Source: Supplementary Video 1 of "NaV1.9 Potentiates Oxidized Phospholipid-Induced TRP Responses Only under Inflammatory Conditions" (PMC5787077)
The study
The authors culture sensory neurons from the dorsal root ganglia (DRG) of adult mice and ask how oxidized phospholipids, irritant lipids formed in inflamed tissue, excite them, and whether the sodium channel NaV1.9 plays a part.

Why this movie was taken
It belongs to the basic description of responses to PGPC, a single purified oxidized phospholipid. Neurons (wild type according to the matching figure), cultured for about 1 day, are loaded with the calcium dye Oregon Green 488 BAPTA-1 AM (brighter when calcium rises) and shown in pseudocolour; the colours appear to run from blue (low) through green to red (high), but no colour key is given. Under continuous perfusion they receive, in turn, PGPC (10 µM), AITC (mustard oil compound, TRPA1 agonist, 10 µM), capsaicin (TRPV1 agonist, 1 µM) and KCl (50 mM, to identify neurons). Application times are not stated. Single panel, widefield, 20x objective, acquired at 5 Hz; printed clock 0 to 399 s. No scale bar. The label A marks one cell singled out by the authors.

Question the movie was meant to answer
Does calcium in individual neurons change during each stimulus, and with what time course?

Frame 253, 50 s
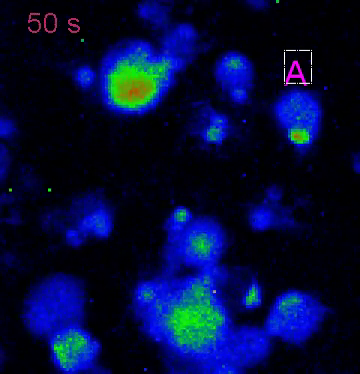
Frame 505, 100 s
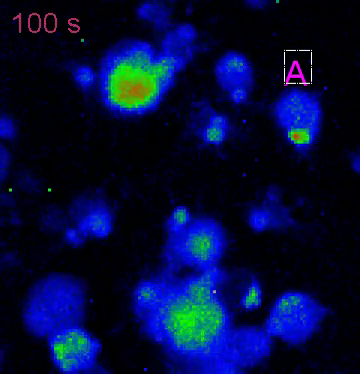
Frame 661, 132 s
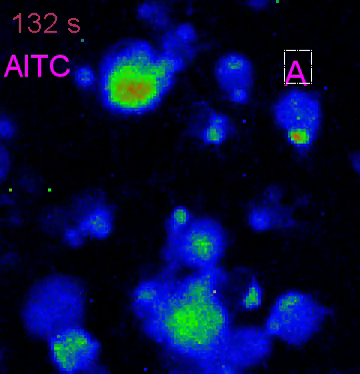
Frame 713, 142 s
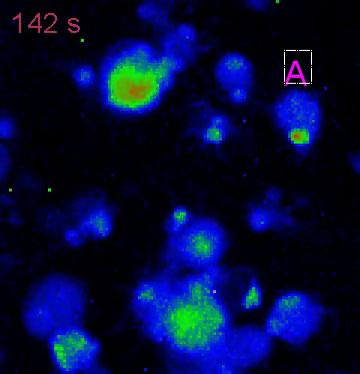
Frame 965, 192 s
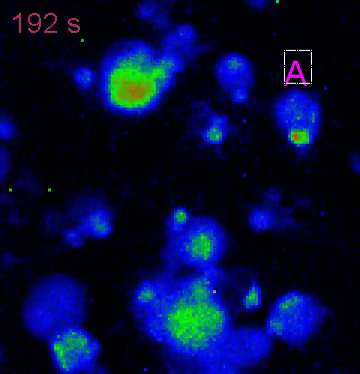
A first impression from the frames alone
Cell A's first transients after PGPC and AITC probably come before the drug arrives. Cell A first fires about 3 s after the PGPC caption (38 s) and about 3 s after the AITC caption (135 s). The KCl step gives an independent arrival time at the same cell: cell A and its nearest neighbour start together about 8-9 s after that caption. The other PGPC responders start about 10 s after theirs, and the capsaicin responders about 17 s after theirs. If the captions mark the steps consistently, cell A's two earliest transients occurred before an effective dose arrived. A pressure or flow change, a trace leading edge of drug, or chance firing would then be more likely than channel activation by the drug. No such early transient follows the capsaicin or KCl captions, so a simple valve response is not reliable either. This matters because cell A is the authors' example cell.

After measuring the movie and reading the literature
Early nerve-cell responses rest on doubtful drug captions
One sensory neuron responds only 2-3 seconds after two drug captions, but image jolts and the paper's own plot suggest that both solutions were changed earlier than captioned, which removes the puzzle for the second drug and leaves one early response to the first drug undecided.

No valve log, tracer or vehicle switch was filmed, so drug arrival at cell A cannot be settled here. What is seen: cell A spikes 2.2 s after the PGPC caption and 3.0 s after the AITC caption, while KCl excites it at 8.6 s, two other PGPC responders start at 9.4-10.2 s, and three capsaicin responders at 17-21 s. The spikes are far above noise. The observation stands, for one cell and two of four steps.

The inference needs captions that mark the switches consistently. Two checks speak against that. The whole field jolts at 30-31, 121-123, 347-351 and 358-362 s; no other sample exceeds 0.05 pixel. The first two jolts precede the PGPC and AITC captions by about 5 and 11 s. KCl has a jolt on each side of its caption, and capsaicin has none, so the marker serves two of four steps. That jolts are perfusion handling is my inference. Fig. 2A plots this same cell (11 of 11 digitised events match), and its arrows, on the movie clock, differ from the captions by +6.5, +11.1, -13.9 and +1.7 s. The first two coincide with the jolts. The arrows have their own problem: capsaicin responses follow theirs by only 2.7-6.7 s.

The AITC spike then looks ordinary. It comes 14.3 s after its jolt, like the two other PGPC responders (14.4 and 15.2 s) and like KCl from its first jolt (15.2-16.8 s). The first PGPC spike remains open. At 7.2 s it is early against that common delay, but not against the second KCl jolt (5.6-7.2 s) or against the arrows (8.7 s, with KCl at 10.3 s). A sensitive cell answering a rising dose is the simplest reading. Video 2 shows a 17 s spread among three responders after one switch, and veratridine responses of DRG neurons differ in latency despite a shared KCl latency.

Simple mechanical triggering fits poorly: the delays differ twofold, and the largest jolt left cell A flat. Chance fits poorly: no event in about 235 s outside the drug epochs. A dilute leading edge remains possible for the PGPC spike and shades into drug activation.

The figure axis also runs 2.5 times longer than the movie clock. Spike decay per frame favours the movie clock, without proving it.

Verdict: real spikes; the claim that both preceded the drug is not supported. It is contradicted for AITC and undecided for PGPC.

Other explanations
R2, a dilute leading edge triggers only A's first PGPC spike before the effective front (about 20%). For: isolated spike, then a burst at 43.9 s with the other cells (44.7, 45.5 s) near the common 14-15 s delay. It differs from the best explanation only in dose. 
R1, a pressure or flow change (about 10%). For: a jolt precedes both early spikes. Against: delays of 7.2 and 14.3 s, and A is flat (244-251 units) from 345 to 363 s through the largest jolt, 0.19 px. Slow pressure changes without image motion are untested. 
R3, chance firing (about 5%). Against: 0 events in about 235 s outside the drug epochs; one cell only, so the rate is poorly known. 
R4, captions right and perfusion fast at A (about 5%). Against: KCl at +8.6 s in the same cell, and jolts before 2 of 4 captions. 
R5, clock error, a separate issue. The axis of Fig. 2A is 2.5 times the movie clock. Spike decay per frame is similar in the two movies (about 0.46 left after 4 frames vs 0.53 after 3), and Video 2 matches Fig. 7A at 1:1, so the movie clock is likelier, not proven; a 2.5-fold stretch would make the delays 5.5 and 7.5 s but leave their order unchanged.

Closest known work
PMC5787077 (source, opened): Fig. 2A is this very cell with different stimulus marks. 
PMC5364547 (opened): nearest other paper. Veratridine onset differs between mouse DRG neurons although all share one KCl latency, so the authors exclude perfusion. Same: latency differences judged against KCl. Differs: other agonist, tens of seconds, no doubtful captions. 
PMC5094666 (opened): OxPAPC excites DRG neurons; in TRPA1 cells a low dose has a slow onset. Differs: no single-cell arrival analysis. 
PMC12379057 (abstract only): small DRG neurons respond to mechanical stimuli; a lead for R1, not a test. 
Left as new: only a timing mismatch in this film and figure, of technical interest.

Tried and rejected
Background brightness as a tracer of arrival: no clean step at PGPC or AITC. Duplicate or spliced frames: none seen in the sampled frames. Motion in Video 2 around its caption: about 0.04 px near 14.6 s, no larger than elsewhere in that film (0.05 at 119.4 s), so the jolt marker does not repeat there. Slow rises in other cells as an arrival marker: weak. One script failed and was redone. Two searches on perfusion artefacts found nothing closer. My first draft gave 75% to the caption explanation for both spikes; aligning all onsets to the jolts lowered this for PGPC.

